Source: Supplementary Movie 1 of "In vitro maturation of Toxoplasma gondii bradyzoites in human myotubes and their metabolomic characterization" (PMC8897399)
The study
The authors set up a cell culture for the tissue-cyst stage of the parasite Toxoplasma gondii, using KD3 cells, an immortalized human skeletal muscle line, as host. KD3 myoblasts are grown to about 70% confluence and then switched to low-serum differentiation medium (2% horse serum, insulin, transferrin, selenite) for 5 to 7 days to obtain myotubes.

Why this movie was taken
It is part of the basic description of the host cells after differentiation. The caption calls the cells myotubes; no individual structure is labelled. The paper presents the movie before the infection experiments, so the cells are presumably uninfected, but this is not stated. Single panel, greyscale transmitted-light view with no fluorescent marker apparent; the exact optical method is not given. The movie is described as real time; the frame interval is not stated and no clock is printed. 63 frames. Scale bar 20 µm.

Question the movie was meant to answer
How do the differentiated cells behave over a short period when watched live; do any move or change shape, and if so which, where and when, or do they stay still?

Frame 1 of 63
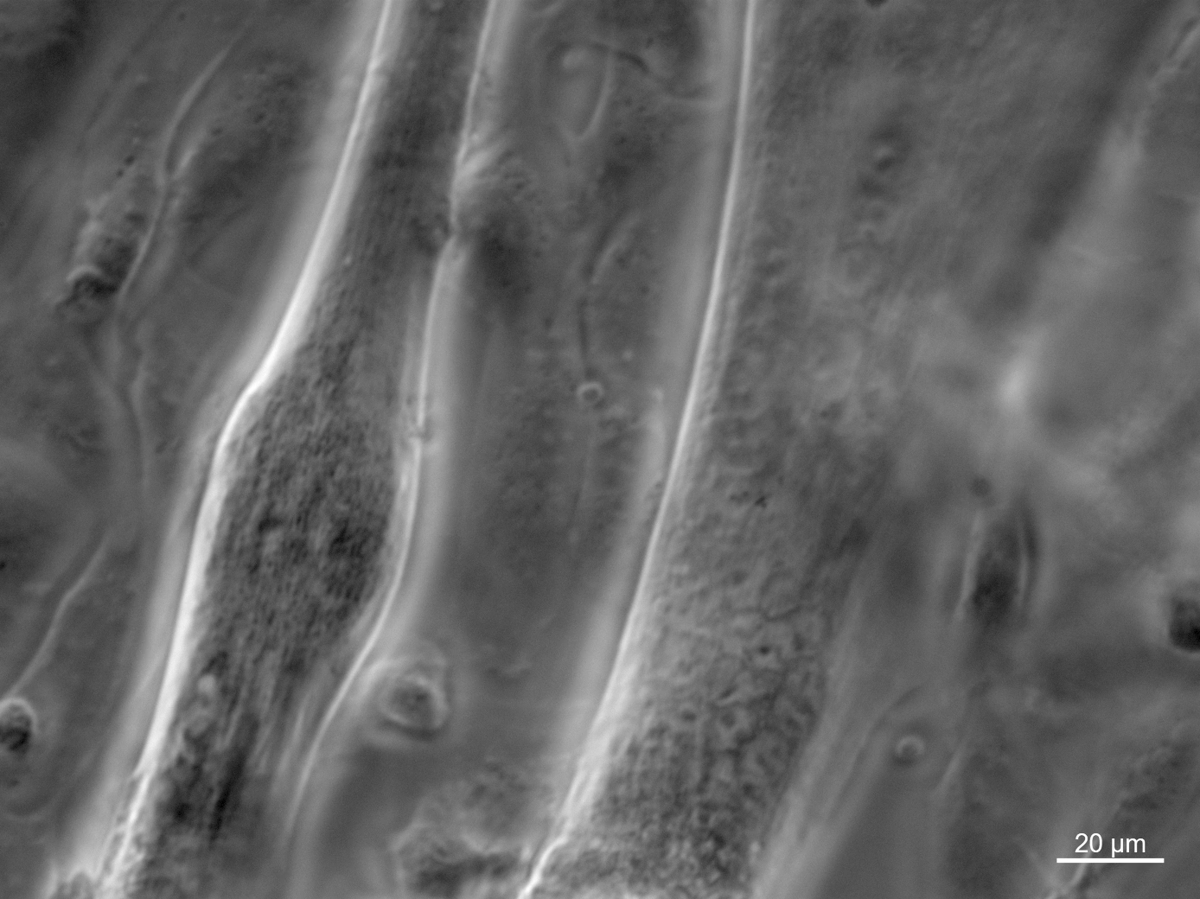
These are KD3 human muscle cells after differentiation. Serum withdrawal makes myoblasts leave the cell cycle, align and fuse into long multinucleated myotubes, which then assemble actin and myosin into myofibrils. In mature myotubes, depolarisation of the membrane releases calcium from the sarcoplasmic reticulum. Calcium binding to troponin frees actin for myosin, and the cell shortens along its axis until calcium is pumped back. Some cultured myotubes do this spontaneously, without a nerve, as in rat cultures (PMC5095645), whereas nerve-free primary human ones typically do not (PMC7909653). Live viewing therefore tests whether these cells have working contractile machinery or only the right shape.

At this moment the culture looks well differentiated: two thick, elongated cells lie roughly parallel, both running out of the field, with flatter, thinner cells between and beside them that may be unfused myoblasts or thin myotubes. The left myotube swells from roughly 20 to 40 µm across, and its granular cytoplasm carries lengthwise streaks, probably aligned myofibrils and the organelles packed between them. The lower part of the right myotube is packed with pale rounded bodies about 8 µm wide, several with a dark central spot. They are probably clustered nuclei with nucleoli, which would fit fusion, although nothing stains DNA here. Clear cross-striations are not resolved, so sarcomere maturity remains inferred. Part-way along, the left myotube's inner edge is notched beside a folded patch of the neighbouring surface, possibly an attachment that would transmit pull. One still cannot show whether any cell is contracting or at rest.

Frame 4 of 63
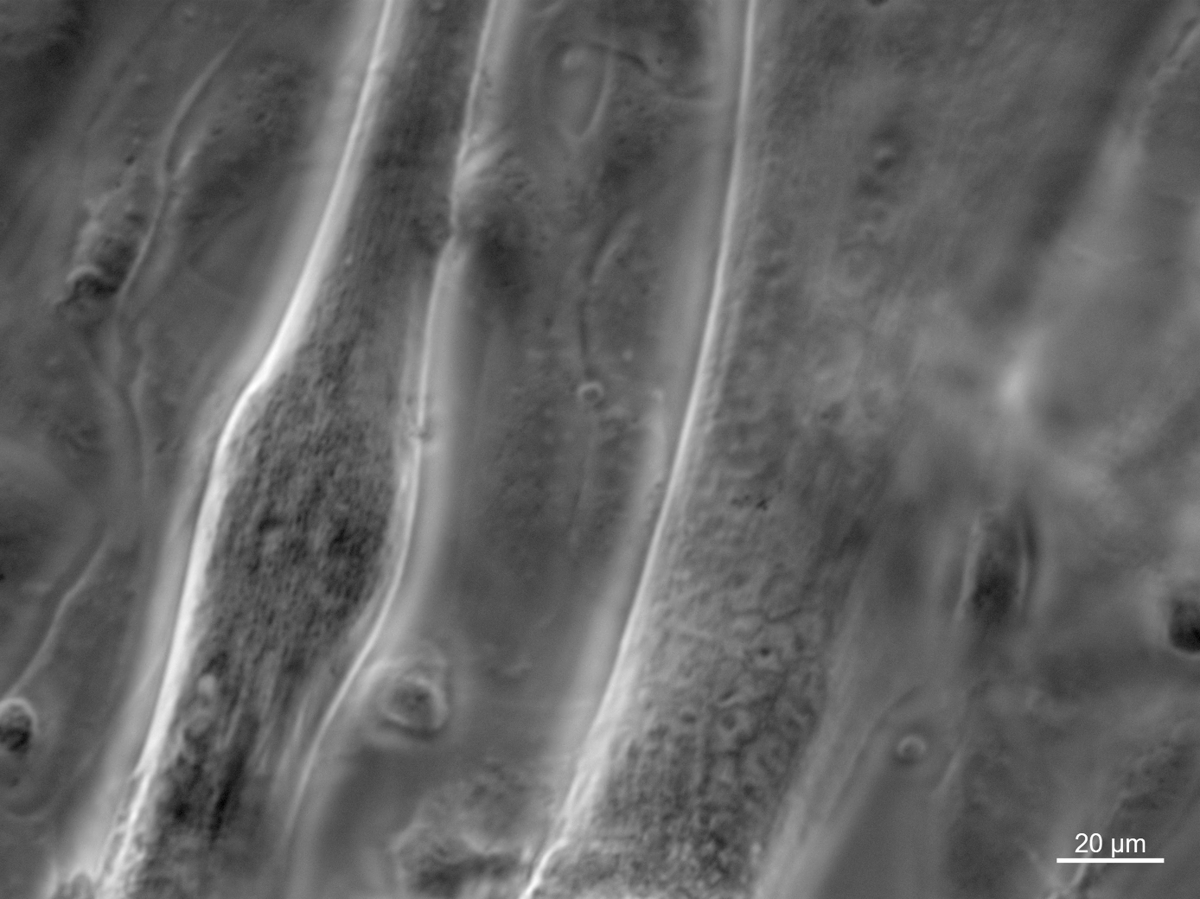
The right myotube is relaxing as the movie opens, so it was probably caught just after a contraction. A pair of dark specks beside its long edge slides about 0.6 µm toward the lower, nucleus-packed part of the cell, mostly between frames 2 and 4, and the long edge, bowed outward at first, eases inward by about half a micrometre. The whole segment moves together, as expected when myosin lets go of actin and stretched elastic elements return the cell to its resting length.

The left myotube eases back too, but only faintly: the outer shoulder of its swelling moves by about 0.2 µm and its granules by about 0.1 µm. The small ring-shaped body on the thin cells between the two myotubes and the flatter cells further away stay put, so this is not a stage shift. The contraction itself came before the first frame, so its onset was not seen. Calcium reuptake into the sarcoplasmic reticulum probably lies behind the relaxation, though nothing here measures calcium.

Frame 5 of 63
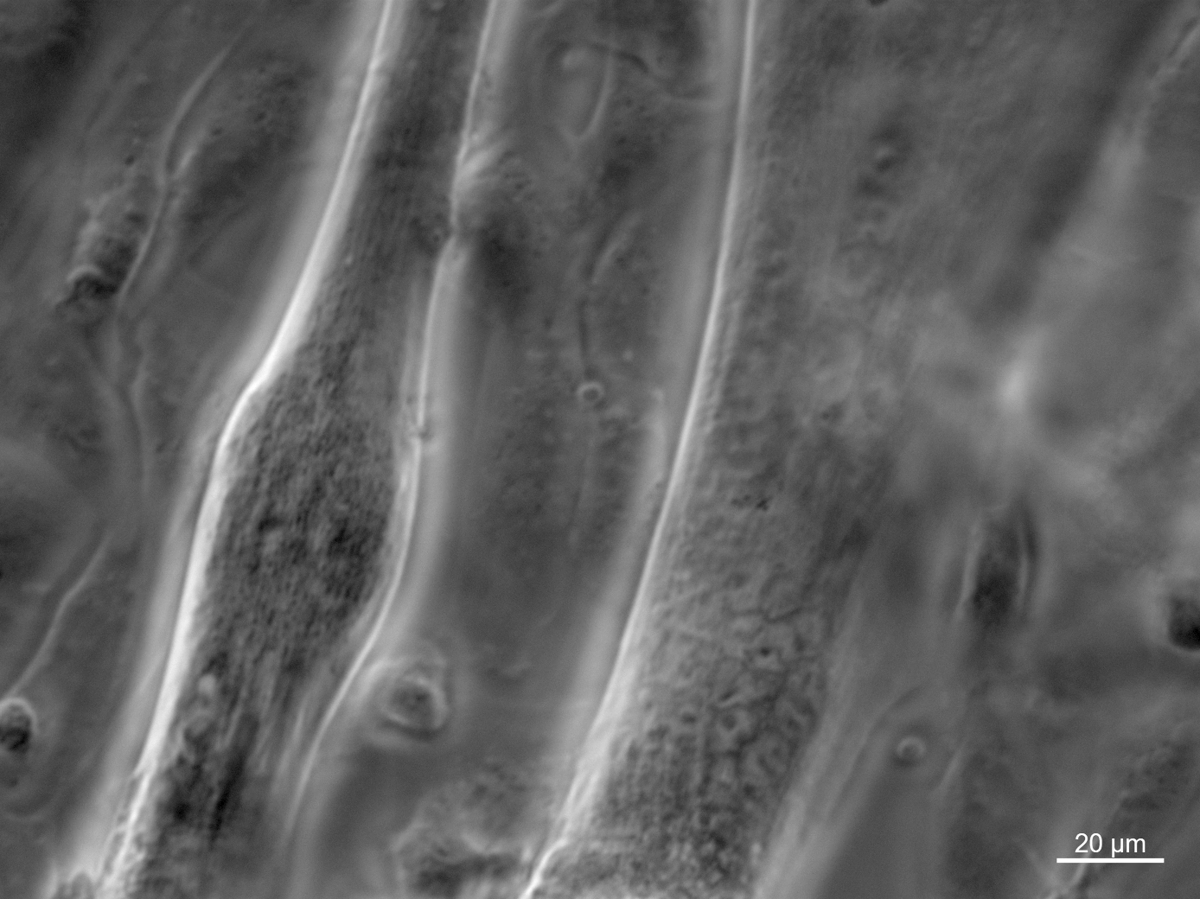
Both myotubes have now almost settled. The right myotube's dark specks move by only a few hundredths of a micrometre, the tail of the relaxation seen in the first frames. The left myotube's outline, the small bright body near its narrowing lower end and the darker patches in its swollen middle hold position to within about 0.1 µm. The flatter cells around them are still.

The only other differences are faint changes in the fine granular texture of the left myotube's swollen region. With no shared direction, they fit small organelles jostling in place, or simply image noise, better than myosin pulling on myofibrils. The relaxed state now begins, with myosin presumably disengaged.

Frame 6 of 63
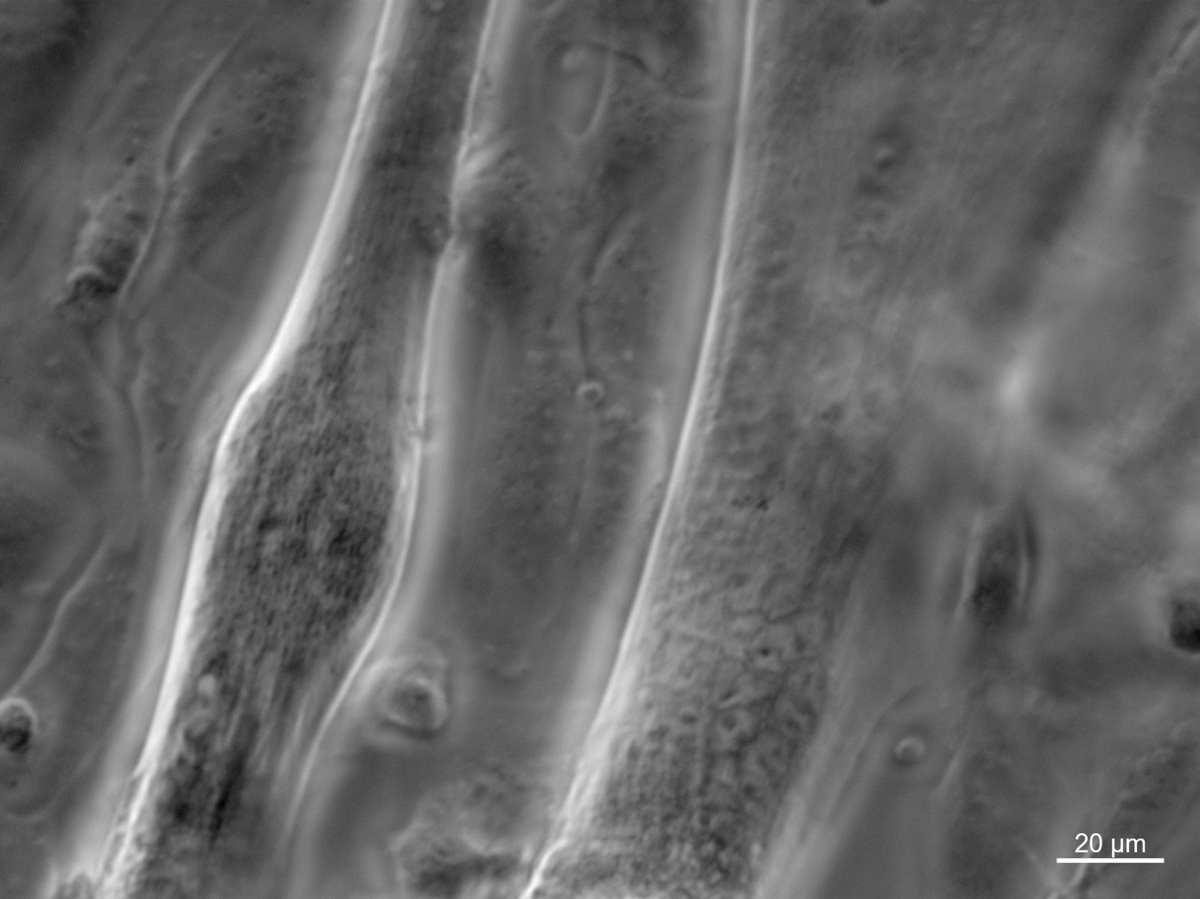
Both myotubes are relaxed. In the left one, the bright body near its narrowing lower end, the dark patches in its swollen middle and the small irregularity on its inner edge all keep their spacing. The rounded body beside that edge is not tugged either, so the myotube has not visibly shortened or pulled on its surroundings. The right myotube and the flatter cells also hold their shape.

The granular texture in the swelling again differs only faintly, with no common direction. It gives no sign of a contraction starting: myosin pulling on aligned myofibrils should carry neighbouring granules together along the cell's axis, as the right myotube's contents moved together while it relaxed. The pause fits a quiet interval between twitches.

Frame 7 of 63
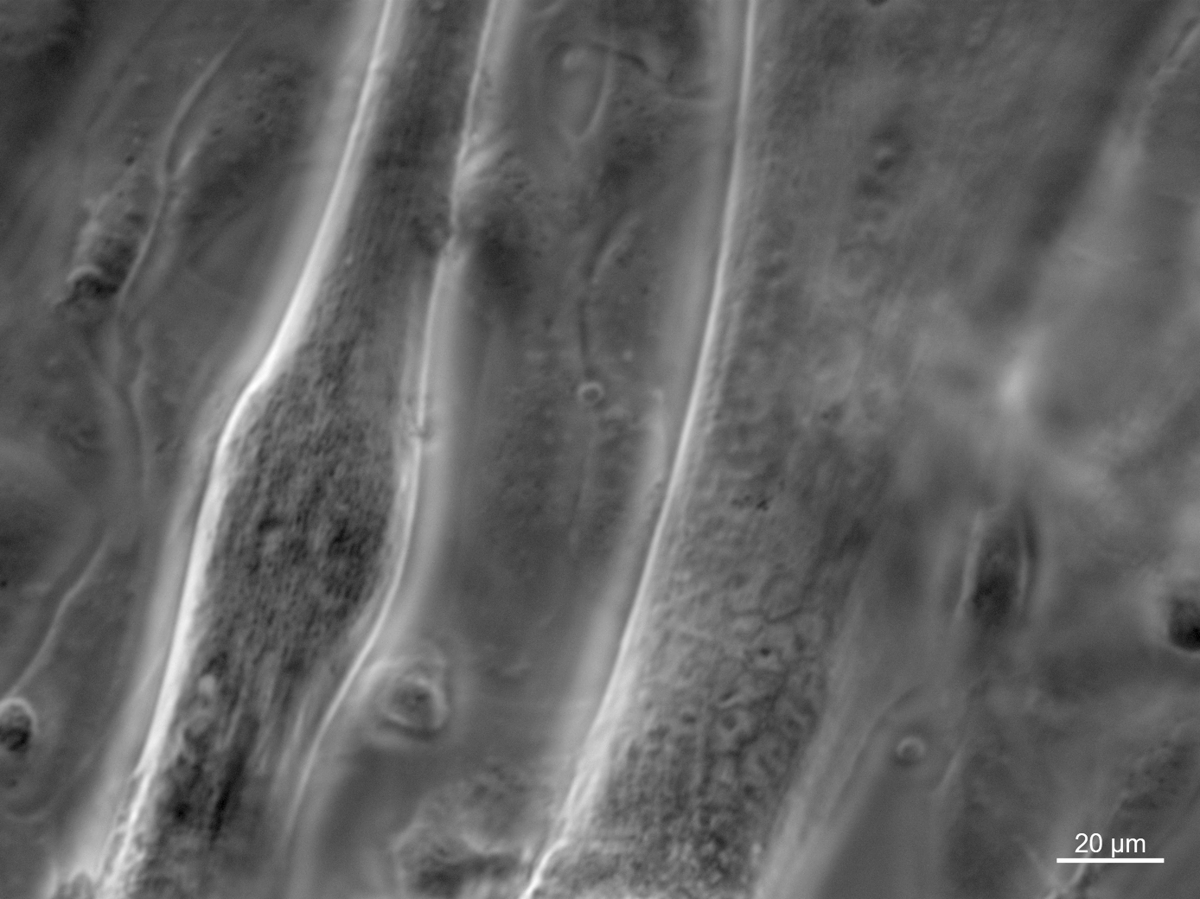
Both myotubes are still at rest. In the left one, the bright body near its lower end, the dark patch in its swollen middle and the irregularity on its inner edge keep their spacing, and the neighbouring rounded body is not pulled. The right myotube and the flatter cells also hold their shape.

Faint differences in the granular texture remain no larger than in earlier steps and share no direction, so they show neither the start of a twitch nor organised transport along the cell. The unchanged spacing along the axis also argues against a slow, sustained shortening since the opening relaxation ended, although steady tension against fixed ends would still go unseen.

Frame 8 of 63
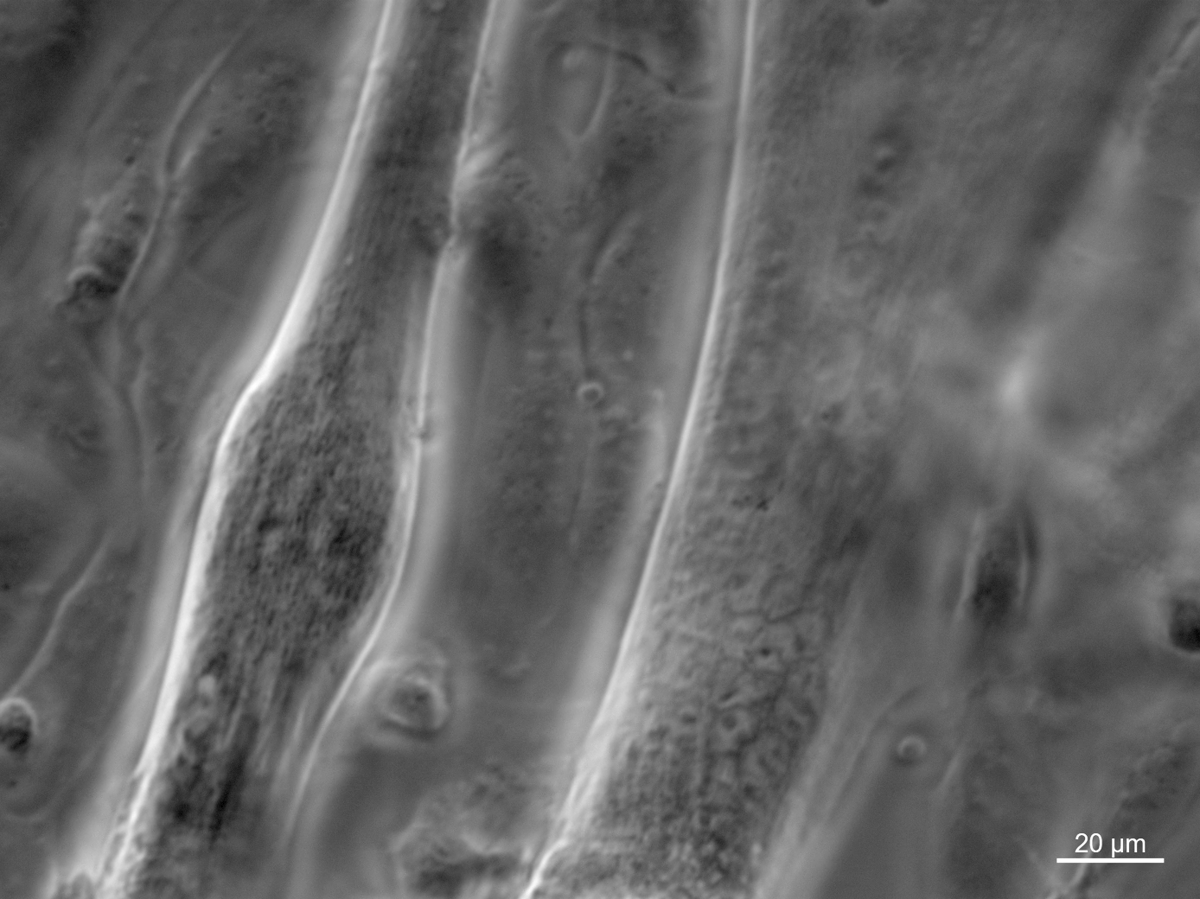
Both myotubes stay relaxed, and this step extends the check to the right-hand side of the culture. The right myotube's lower part holds its mesh of dark lines around pale rounded bodies in the same arrangement. The thin cells beside it, the spindle-shaped body among them and the small round body nearby also keep their positions relative to one another. If the right myotube were shortening, its mesh should shift or distort along the cell axis, and any neighbours attached to it might be pulled along; neither is seen.

The left myotube's swollen middle and inner-edge notch are likewise unchanged. Quiescence is therefore shared across the visible culture at this moment. After the relaxation seen in the opening frames, it is most simply a resting interval between twitches, although steady tension would look the same.

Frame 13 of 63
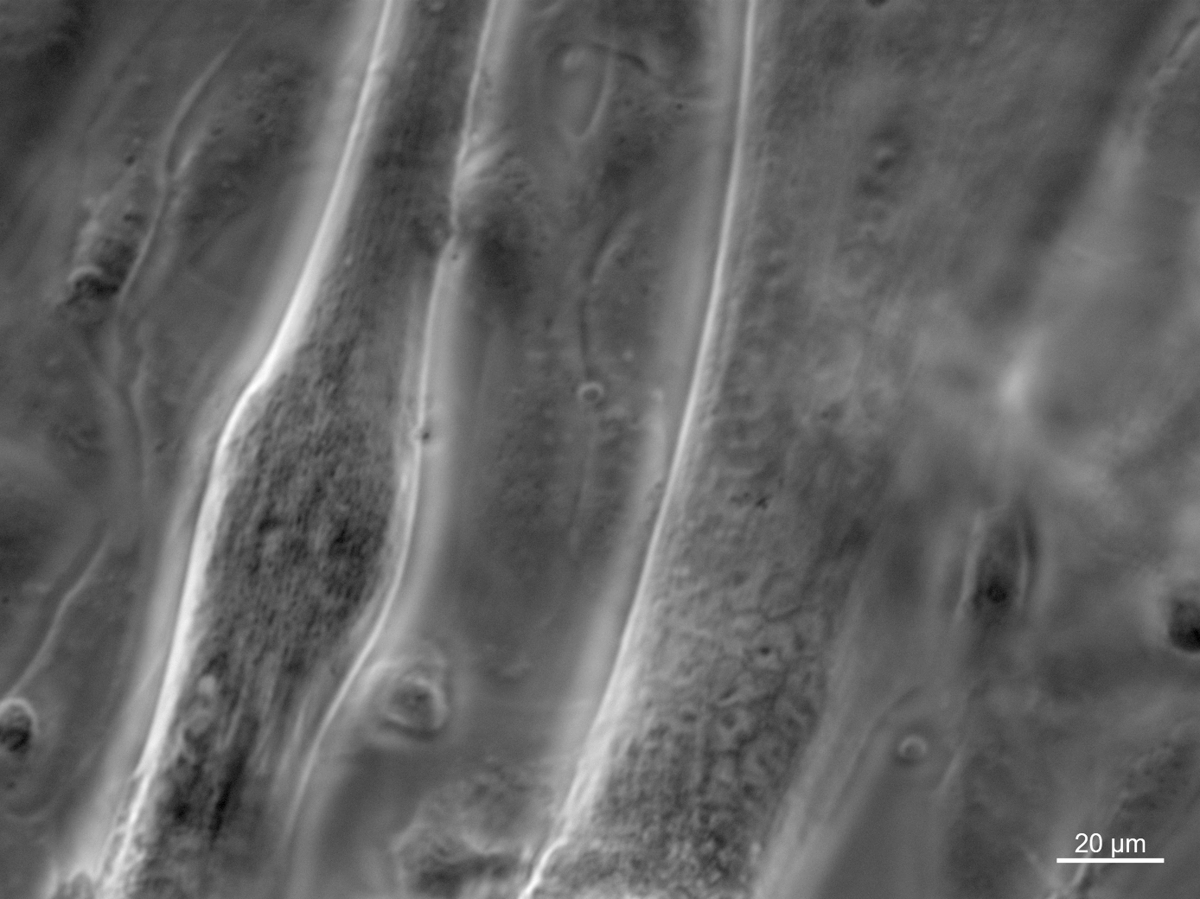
The right myotube twitches at frame 13, after staying at rest through frame 12. In that single step its paired dark specks jump about 0.5 µm toward the upper end of the cell, the mesh in its lower part shifts the same way by about 0.4 µm, and the long edge bows outward by a similar amount. Myosin pulling on aligned myofibrils would do this: at nearly constant volume, a shortening segment thickens and pushes its edge out. The trigger, presumably a membrane depolarisation or calcium release, is not seen.

The left myotube moves in the same frame, though by much less: the outer shoulder of its swelling slides about 0.2 µm and the granules beside it about 0.1 µm. The ring-shaped body and the flatter cells between the two stay put, so a stage shift does not explain this.

A dark point over the distant spindle-shaped cell sharpens and slides along it while the cell's outline stays fixed. It is probably a loose particle drifting above that cell rather than a part of it, because contraction should move the cell too.

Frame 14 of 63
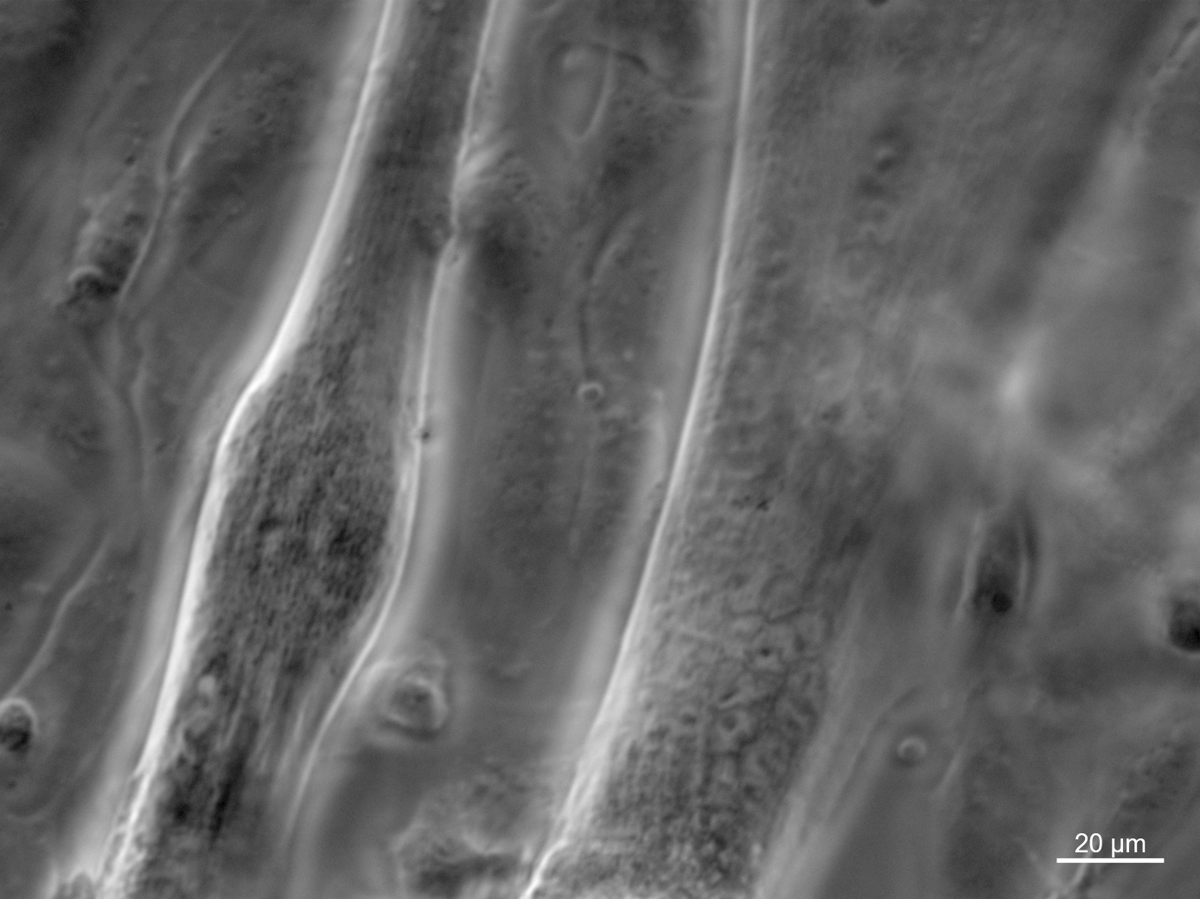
The right myotube relaxes from its twitch within this one frame. Its paired dark specks slide back about 0.5 µm to within 0.1 µm of where they had rested, and its long edge loses its outward bow. The left myotube's small shift reverses in the same step. Return to the earlier arrangement fits elastic recoil once calcium is pumped back and myosin lets go, though neither is labelled; creep or remodelling would have left the cell displaced.

Short crosswise bars lie just inside the right myotube's edge. They are irregular and roughly 4 µm apart, wider than a sarcomere of about 2 to 2.5 µm, so they are more likely rows of organelles or folds than striations and do not establish contractile maturity.

The dark point over the spindle-shaped cell keeps sliding while that cell's outline stays put, which again suits a loose particle drifting above it.

